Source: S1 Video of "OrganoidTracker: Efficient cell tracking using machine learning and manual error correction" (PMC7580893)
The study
The authors develop software to follow individual cells in time-lapse movies of intestinal organoids, mini-organs grown in vitro that model the small intestinal epithelium. A neural network detects nuclei, an algorithm links them over time, and a user checks flagged links. Species is not stated in the text available.

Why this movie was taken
It is the microscopy recording of one organoid used as the fully tracked example; no treatment is mentioned. Nuclei are fluorescent through H2B-mCherry. Colours show depth in the image stack, not different markers or cell types; which colour is nearest the objective is not stated. Fluorescent material from dead cells can also be visible in such recordings. Single panel, 325 frames, 12 min apart, with a printed clock from 0.0 h to 64.8 h. Original data: 0.32 µm pixels, 2 µm between z-layers; the scale of this rendered video is not stated and no scale bar is seen in the first or last frame. No structures are labelled in those two frames.

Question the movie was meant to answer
What do the organoid and its individual nuclei do over about 65 h, and where in the organoid?

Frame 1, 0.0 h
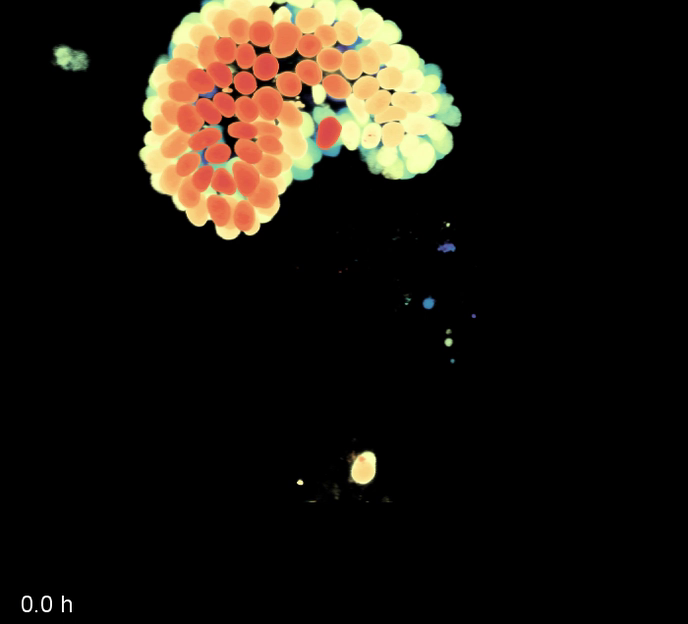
An intestinal organoid is a closed epithelial sheet, one cell thick, wrapped around a fluid-filled lumen. In other work, its budding crypts hold dividing stem cells nestled among Paneth cells. Their daughters are pushed toward villus-like regions, where they differentiate and are eventually shed into the lumen, so growth reflects division outpacing loss. H2B-mCherry labels chromatin, so the movie can report nuclear movement, mitosis and fragmentation of dying nuclei, but not cell type, membranes or the lumen itself. Following each nucleus for about 65 h asks where cells are born, how far they travel and where they are lost.

At the start, the organoid is already well established and non-spherical: the epithelium curves into two rounded lobes joined across a concave stretch. Smooth oval nuclei pack closely along both lobes, and the nucleus-poor gaps between the upper layers fit a hollow interior. The lobes are probably crypt buds and the bridge more villus-like, but shape alone cannot prove it. Most visible nuclei look like interphase, with no unmistakable mitotic plate; one speckled nucleus in the smaller lobe is ambiguous. Scattered fluorescent bodies outside the epithelium are probably remnants of dead cells. The organoid's far edge is cropped, so not every cell is visible.

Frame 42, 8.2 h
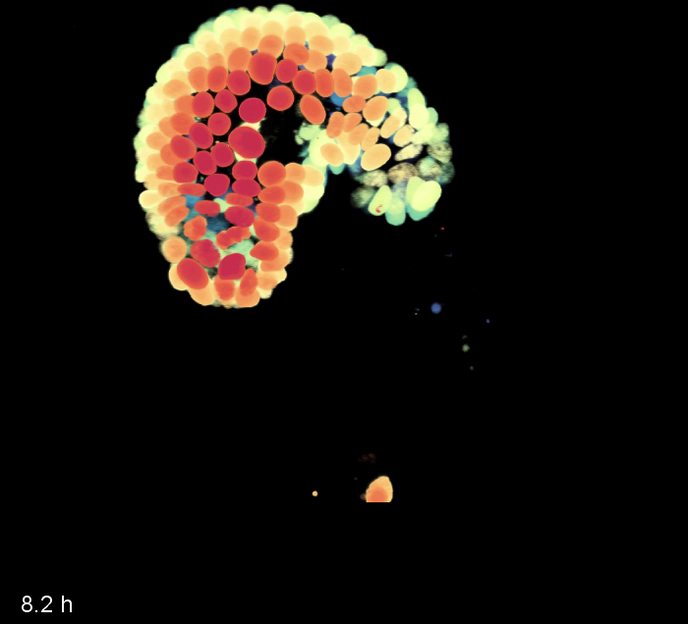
Both lobes lengthen as the epithelium adds cells in a burst of divisions between about 5 and 8 h. The larger lobe's tip advances steadily, farther than the outside debris drifts, so this is not just the organoid shifting. In the smaller lobe, one nucleus condenses into a ring by 5.4 h and two separate chromatin bodies lie there by 6.0 h, consistent with a completed mitosis. Beside it, a ragged clump gives way within 12 min to two dim, mottled ovals, so at least some mottled nuclei are probably newborn daughters with weak H2B-mCherry signal rather than dying cells. Ragged chromatin masses flank the larger lobe's tip at 5.8–6.2 h and smooth nuclei replace them by 6.8 h; another nucleus is a ragged bar at 8.2 h. Proliferation in both lobes, with none seen in the bridge, supports their being crypts.

At the concave bridge, a nucleus bulges and leaves the epithelium on its outer, basal side by about 3.6 h. It swells abruptly into a diffuse round body by 5.0 h, drifts toward the smaller lobe's tip, collapses to a compact body by 6.8 h and leaves small fragments there at 8.2 h. The sequence makes one cell leaving basally and dying likely, an unusual route because normal shedding is into the lumen.

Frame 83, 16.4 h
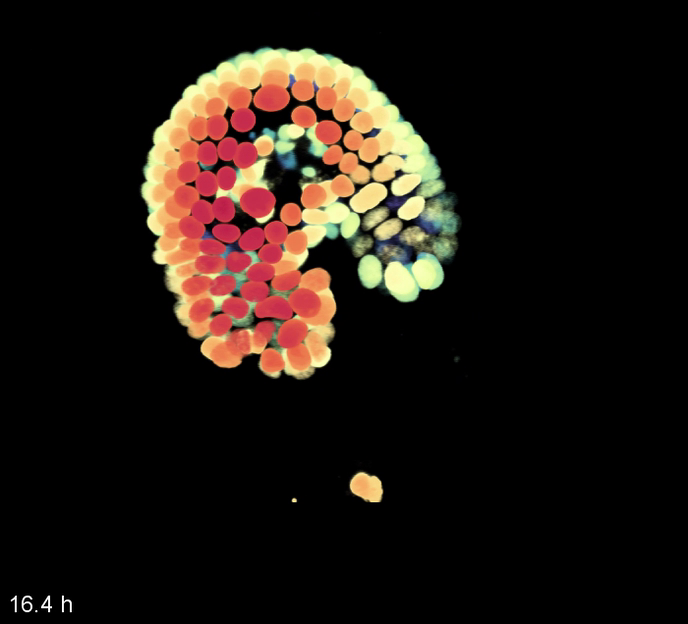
The larger lobe sharpens into a distinct bud: cells along its inner side bulge outward from about 11 h, leaving a step where the lobe meets the bridge. Division pressure and contraction at the neck, as described in other budding crypts, could both contribute, but neither is measured here. Both lobe tips advance about 1.5 to 2 times as far as the convex back, which moves the same way, so the organoid shifts bodily as well as elongating.

Divisions continue in both lobes to about 11.5 h, then become rare. In the smaller lobe, a ragged cluster at 9.0 h gives a bright, compact bar by 9.4 h that broadens into an oval by 10.4 h, as expected of a newborn nucleus decondensing. A mottled nucleus also condenses at 10.2 h and breaks into separate ragged bodies by 10.6 h, probably dividing. That argues against these dim cells all being Paneth cells, which do not normally divide, and favours weak H2B-mCherry.

In the bridge, upper-layer nuclei thin out around a widening gap. One nucleus leaves the upper layer near 11.8 h, lies progressively deeper over the next 24 min and splits into two or three bodies by 12.6 h, so it is probably shed into the lumen and fragments there. Its remains persist among the compact bodies in the gap at 16.4 h.

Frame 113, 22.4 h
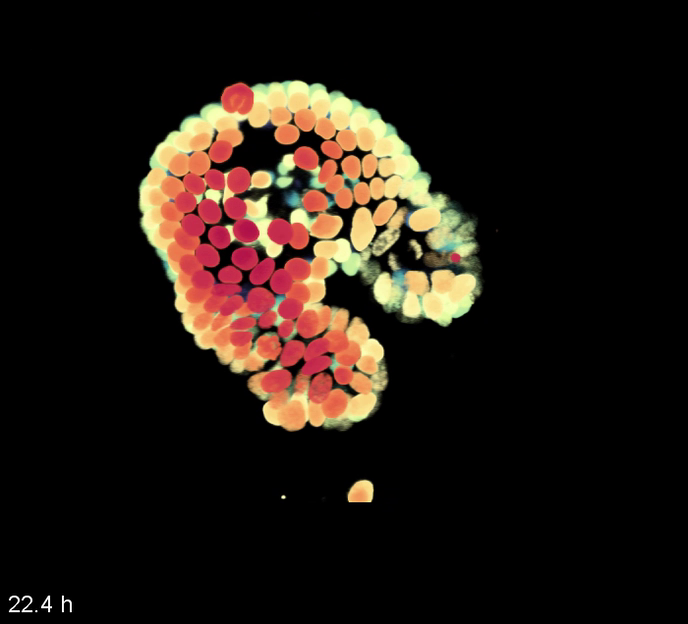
Cells multiply in a second burst in both lobes while the bridge and back lose them. At the smaller lobe's tip, large smooth nuclei divide close together: one condenses at 19.8 h, and by 20.2 h its chromatin lies as two compact, separated bodies that broaden into nuclei over the next hour, while neighbours form rings and clumps. The two bodies sit on the lobe's inner side, as in other crypts, where nuclei move apically to divide and daughters return basally (PMC9708068). Mottled nuclei divide too: one goes from ring to separated bodies between 19.4 and 19.8 h, another from ring to two ragged plates between 22.0 and 22.4 h. In the larger lobe, a big nucleus turns speckled at 18.4 h, then ragged, and smaller nuclei occupy its place afterward. This bud lengthens and curves, outpacing the organoid's bodily drift.

In the bridge, a large nucleus beside the gap shrinks and sinks to deeper levels between 17.0 and 17.4 h, then disappears, fitting shedding into the lumen. On the convex back, another leaves its place between 22.0 and 22.2 h; a swollen, creased body at the opposite depth, beyond the surface nuclei, now overlies the outer edge, probably the same cell exiting basally. The organoid therefore seems to lose cells by both routes.

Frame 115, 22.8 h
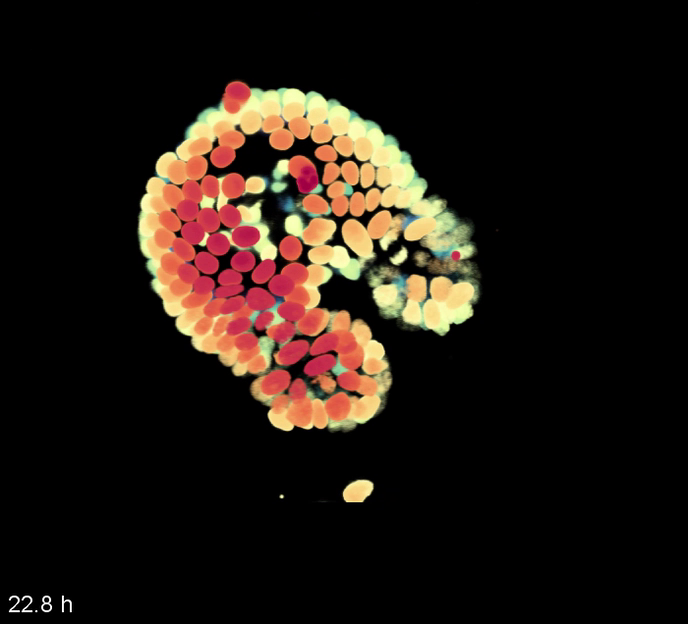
The bridge loses a cell while both lobes make new ones. At 22.4 h an intact nucleus sits beside the bridge gap; by 22.6 h its place is empty and a swollen round body lies nearby, and by 22.8 h a smaller, lobed body has shifted farther along the gap. These are probably one dying cell, its chromatin swelling and then fragmenting within about 24 min. The body's depth lies beyond the surface nuclei, favouring basal exit over shedding into the lumen. On the convex back, the suspected basal exit also splits into adjoining lobes, so it too is probably dying.

In the larger bud, a coarsely speckled nucleus collapses into a ragged cluster by 22.8 h, as in mitotic entry. Another becomes ragged and then leaves the surface layer, perhaps moving lumenward to divide. In the smaller lobe, a mottled nucleus compacts into a bar within 12 min and by 22.8 h has parted into two parallel, curved bars. This is the geometry of separating chromosomes, so this dim cell is dividing rather than fragmenting.

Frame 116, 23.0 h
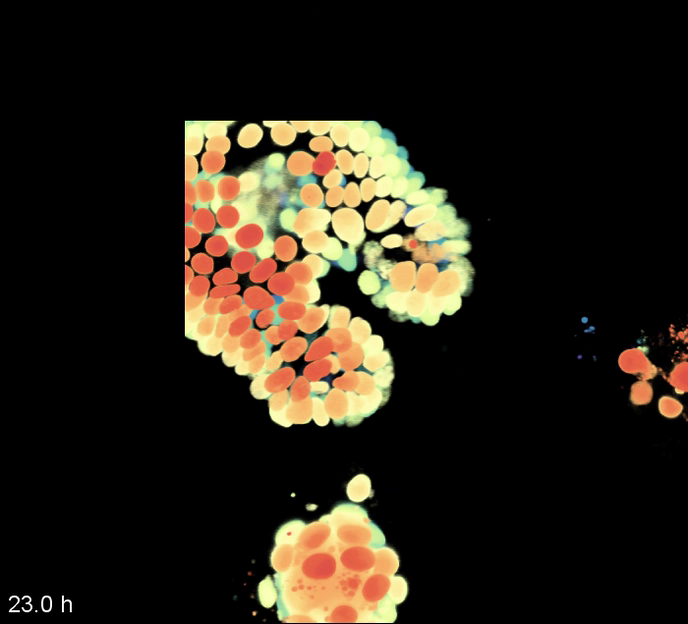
The organoid keeps its overall architecture while its larger bud carries a cell further into division: where chromatin was a ragged cluster, a compact bar now lies, consistent with chromosomes aligning or beginning to part, though a partner is not clearly seen. The smaller lobe shifts toward the larger one, and a smooth oval nucleus now lies where the two parallel bars sat, probably a daughter re-forming its nucleus. In the bridge, the suspected dying cell moves farther from the gap as one compact body, still at a depth distinct from the surface nuclei, with less obvious lobes.

The imaged volume was repositioned, so the missing convex back is not cell loss, and the suspected basal exit there can no longer be followed. A haze appears at the same moment inside this organoid and inside a newly visible neighbour, and the whole scene is brighter, so a change in acquisition or display explains it better than sudden release of dead-cell material. The neighbour has large nuclei around a centre containing small fragments, perhaps a cyst holding shed cell debris.

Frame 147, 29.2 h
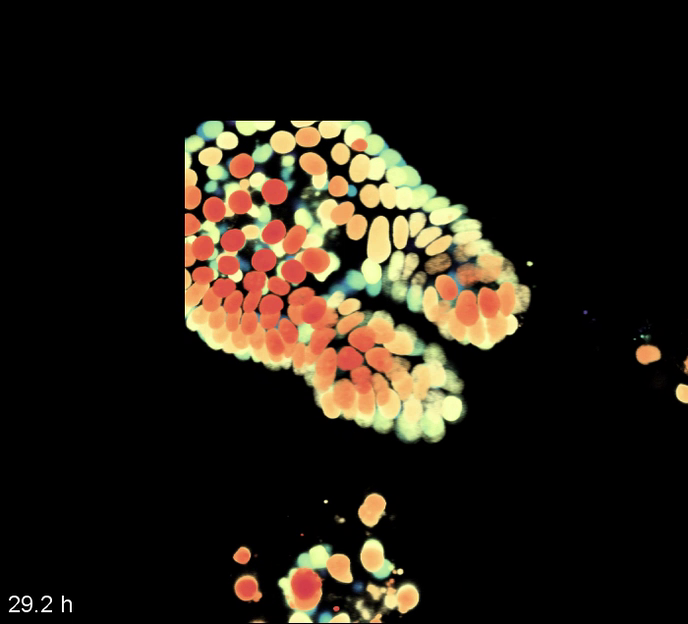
The organoid turns from two diverging lobes into a pair of nearly parallel buds, narrowing the concave bridge to a cleft. Both tips advance, and the larger lobe also lengthens and slims. At the smaller lobe's neck, crowded nuclei become narrower and line up across the sheet; one broad oval nucleus stretches progressively after about 25 h, suggesting its cell is being squeezed into a taller column. In other organoids, apical actomyosin contraction and lumen shrinkage help crypts fold (PMC11999871), and both are possible here. The larger lobe finishes its round of divisions first, with a ring-like figure at 24.0 h and ragged chromatin near its neck until about 24.4 h; division figures then become scarce, so most later shape change here is repacking. Dim, mottled nuclei persist in the smaller lobe.

The interior haze disappears by 23.2 h, so it was an imaging change.

The neighbour, still ring-like at 26.2 h, collapses by 26.8 h, then breaks into separated rounded nuclei and fragments, probably dying. The budding organoid stays intact, arguing against general culture failure.

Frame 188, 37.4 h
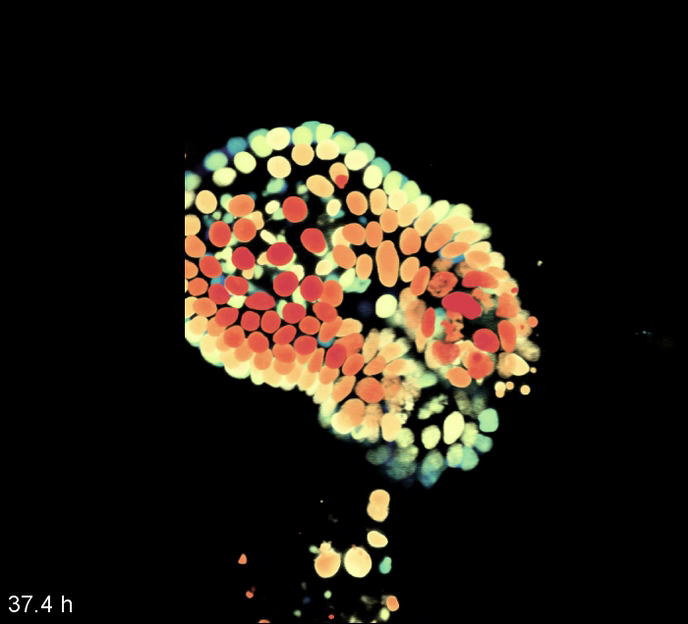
The two buds keep thickening and turn past each other, closing the cleft in projection. The smaller lobe's bud shifts to one depth and the larger lobe's tip to another, so the buds probably overlap rather than fuse. The smaller lobe's bud also broadens, with nuclei encircling a nucleus-poor centre, probably its lumen.

After a pause of several hours, both buds divide again from about 30 h. In the smaller lobe's bud, a speckled nucleus at 32.6 h becomes a ragged double bar at 33.0 h and two nuclei by 33.4 h. In the larger lobe's bud, a clump at 31.8 h parts into two compact bars by 32.6 h. More condensed figures follow in both, up to 37.4 h. Near the smaller lobe's tip, ragged chromatin breaks into bits at 31.0–31.4 h, and small round bodies collect outside that tip from 31.8 h. They are probably apoptotic fragments expelled basally, so loss is not confined to the bridge and back.

The stretched neck nucleus holds its shape for 8 h, suggesting a sustained constraint. A smooth nucleus in the bridge gap also persists, arguing against rapid death. The neighbour's rounded remnants dwindle, supporting its death.

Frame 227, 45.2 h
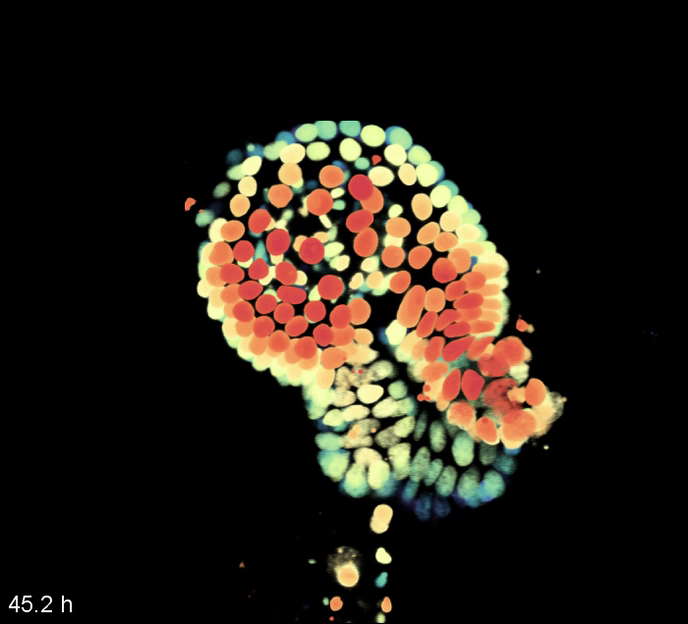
The organoid now resolves into a rounded central body feeding two crowded buds, a shallow one from the smaller lobe and a deeper one from the larger. As the organoid drifts, the body's cropped far side comes into view, so those added nuclei are not new cells. Over the body, large smooth nuclei stay widely spaced and rearrange slowly, fitting a more differentiated villus-like region. Beneath them, small irregular bodies persist at intermediate depth, favouring shed cells in the lumen over deeper epithelial nuclei, though engulfed fragments remain possible.

The round of divisions ends early. In the shallow bud, a condensed bar at 37.6 h is two stacked bars by 38.0 h and two separate nuclei by 38.4 h, and the deep bud shows paired figures near 38.2 h. Few divisions follow between about 40 and 44 h, so the narrow nuclei that align across the shallow bud's neck reflect mostly repacking. Round fragments also appear inside this bud at 38.4–40 h, probably a cell dying within the sheet. A large mottled nucleus at its tip lasts from about 41 to 45 h, too long for ordinary mitosis. Slender nuclei line up in the deep bud, suggesting tall, crowded cells. Compact fragments remain in the cleft and near the deep bud's base, so death continues or its debris clears slowly.

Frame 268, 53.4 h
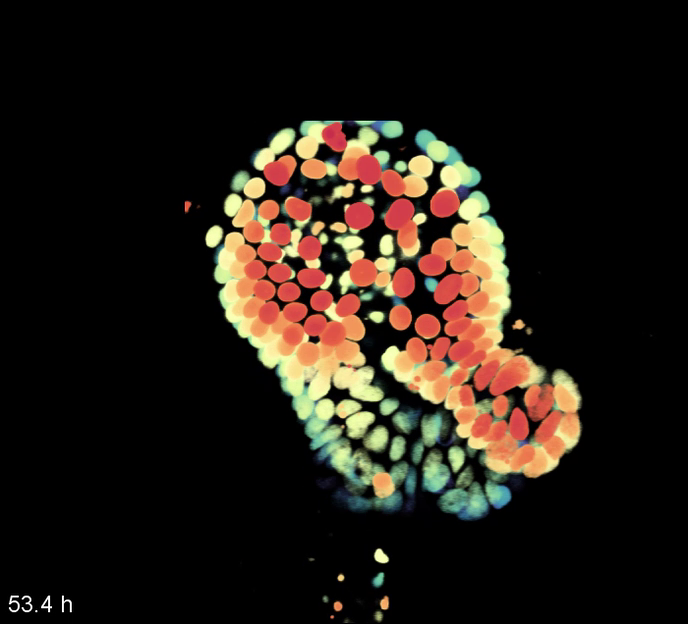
The organoid keeps allocating growth to its buds while its central body stretches. The body lengthens and narrows slightly, and its large smooth nuclei spread farther apart, as expected if few cells divide there while the sheet extends; luminal pressure might help. Small bodies persist beneath them in a loose cluster, still fitting shed cells in the lumen.

Both buds divide again. Compact bars and clumps appear in the deep bud between about 47.6 and 49.6 h, and at the shallow bud's neck a speckled nucleus at 51.6 h becomes ragged and is replaced by smaller nuclei by 52.8 h. The shallow bud matures most clearly: its ragged tip, with the large mottled nucleus, resolves by about 49 h into smooth nuclei encircling a nucleus-poor centre, probably a small lumen, and the tip then advances. The deep bud remains at a separate depth, supporting overlap without fusion, and its step against the body smooths into a broad taper.

The stretched neck nucleus lasts until 51.8 h. At 52.0 h a swollen body underlies a neighbouring nucleus where it had been; over the next 48 min a paler, lobed body lies progressively deeper there, and only a small remnant is left by 53.4 h. The cell probably rounded up, was shed into the lumen and fragmented.

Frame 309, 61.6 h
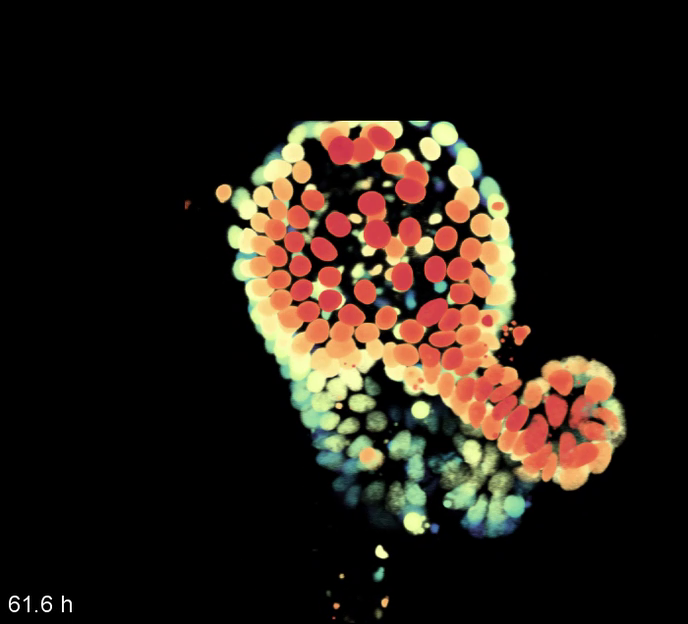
The organoid sharpens its shallow bud into a rounded head on a slender stalk. The tip advances well beyond the central body's drift, stalk nuclei line up obliquely, and head nuclei arrange radially around a clearer centre, fitting tall crypt cells around a lumen. Division supplies cells here: a speckled nucleus at 56.4 h becomes a ragged bar at 56.8 h and smooth nuclei follow. Neck contraction probably contributes. The deep bud's nuclei part into two fan-like clusters, and in the authors' tracked reconstruction a cleft deepens between two rounded heads, favouring early bifurcation. Speckled rings there at 56.6 and 57.4 h fit mitosis, while round bright bodies at its margin by 58.4 h fit death, so both probably occur.

Cell loss becomes easier to trace. On the body's convex flank, a nucleus already protruding detaches by 56.6 h, becomes lobed by 57.0 h, then rounds and shrinks, supporting basal exit with death. Across the body, another protrudes until 57.0 h and is reduced to a compact remnant by 57.2 h. Fragments gather outside the stalk's base from 57.6 h, and compact bodies appear around the deep bud.

Within the body, smooth nuclei reposition across the former gap above the bud junction, suggesting that the sheet rearranges while losing cells.

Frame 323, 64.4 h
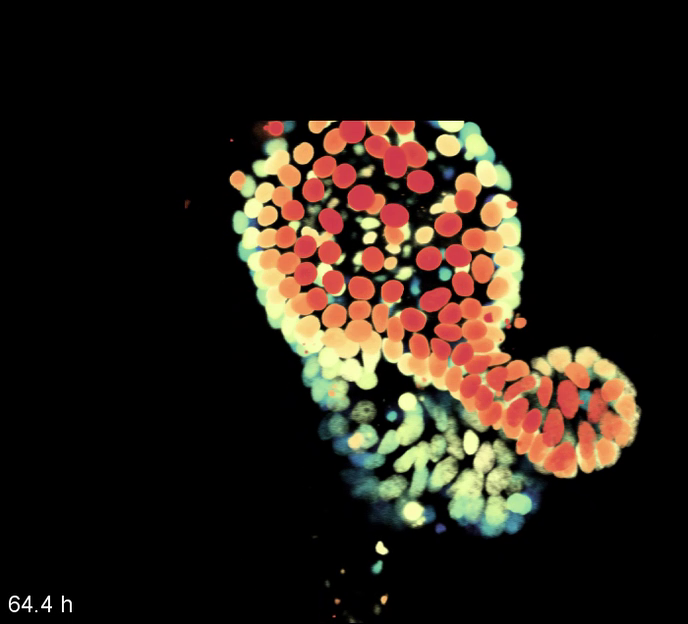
The central body keeps rearranging its sheet even in these last hours. Broad, smooth nuclei over its middle travel one to slightly more than two nuclear diameters toward the far, cropped end, opening a gap behind them, while flank nuclei near the stalk move half a diameter or less. The small bodies beneath shift much less, so they are not carried with the moving cells, which fits shed material in the lumen. Crawling or uneven stretch of the sheet could drive this, and neither can be separated here.

The shallow bud's head now reads as a near-continuous ring of tall nuclei around a clearer centre, fitting a polarized epithelium around a lumen. Ragged chromatin near its base at 62.8 h is replaced by smooth nuclei by 63.2 h, consistent with a late division, and its nuclei advance less than one diameter, so repacking dominates over elongation.

In the deep bud, slender nuclei occupy the gap between the two fans in projection, but the authors' tracked reconstruction still shows two rounded heads with a cleft between them, so bifurcation remains the better reading. In other work, organoid crypts also split late in recordings (PMC9708068). Rounded bodies at this bud's base and margin persist, so debris clears slowly.

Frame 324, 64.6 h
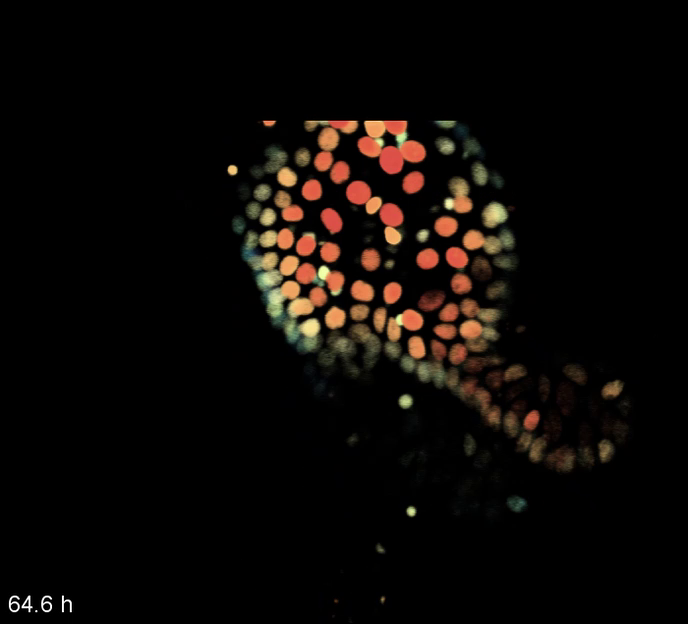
The organoid keeps its architecture: nuclei in the body, stalk and shallow bud hold almost the same positions and shapes, so the sudden fading is an acquisition or display change, not loss of cells or chromatin within 12 min.

With the signal lower, differences in H2B-mCherry per nucleus become visible. Most body nuclei stay bright, while stalk and head nuclei at similar depth are roughly a third as bright in this display. Repeated division probably dilutes labelled histone in the bud, whereas slowly or non-dividing villus-like cells retain more, although reporter expression could also differ. One bright nucleus among dim neighbours in the stalk, and one dim nucleus in the body, show that individual cells vary too. The deep bud nearly disappears, but its greater depth could contribute. Compact round bodies beside it remain visible, fitting condensed dead-cell chromatin. Mottling in the dimmest nuclei may partly be weak, noisy signal.

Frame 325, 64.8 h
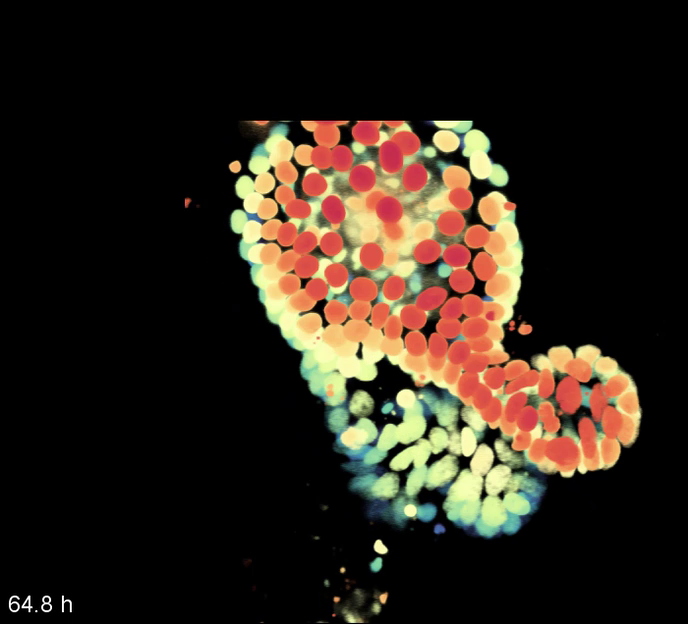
The organoid ends with its architecture intact: deep-bud nuclei reappear in their crowded groups, so their near-disappearance at 64.6 h was mainly weak displayed signal, not loss. Stronger display now hides most differences in H2B-mCherry: the formerly dim body nuclei match their neighbours. The proposed dilution through division therefore rests on the dimmer frame alone. Mottling remains only in some weaker, deeper nuclei, fitting weak signal rather than a distinct cell state.

Several mid-body nuclei move up to about half a nuclear diameter farther toward the cropped end, while those near the bud junction barely move, so uneven rearrangement or stretch of the sheet continues. The bodies beneath them fit shed luminal material. The haze comes with the brighter display, as it did when imaging changed at 23.0 h, so it is not evidence of new shedding. Fragments beside the stalk's base were faint before, so they are not new deaths.

Over 65 h, the buds grow by repeated divisions and repacking, while the body rearranges and loses cells both into the lumen and basally.

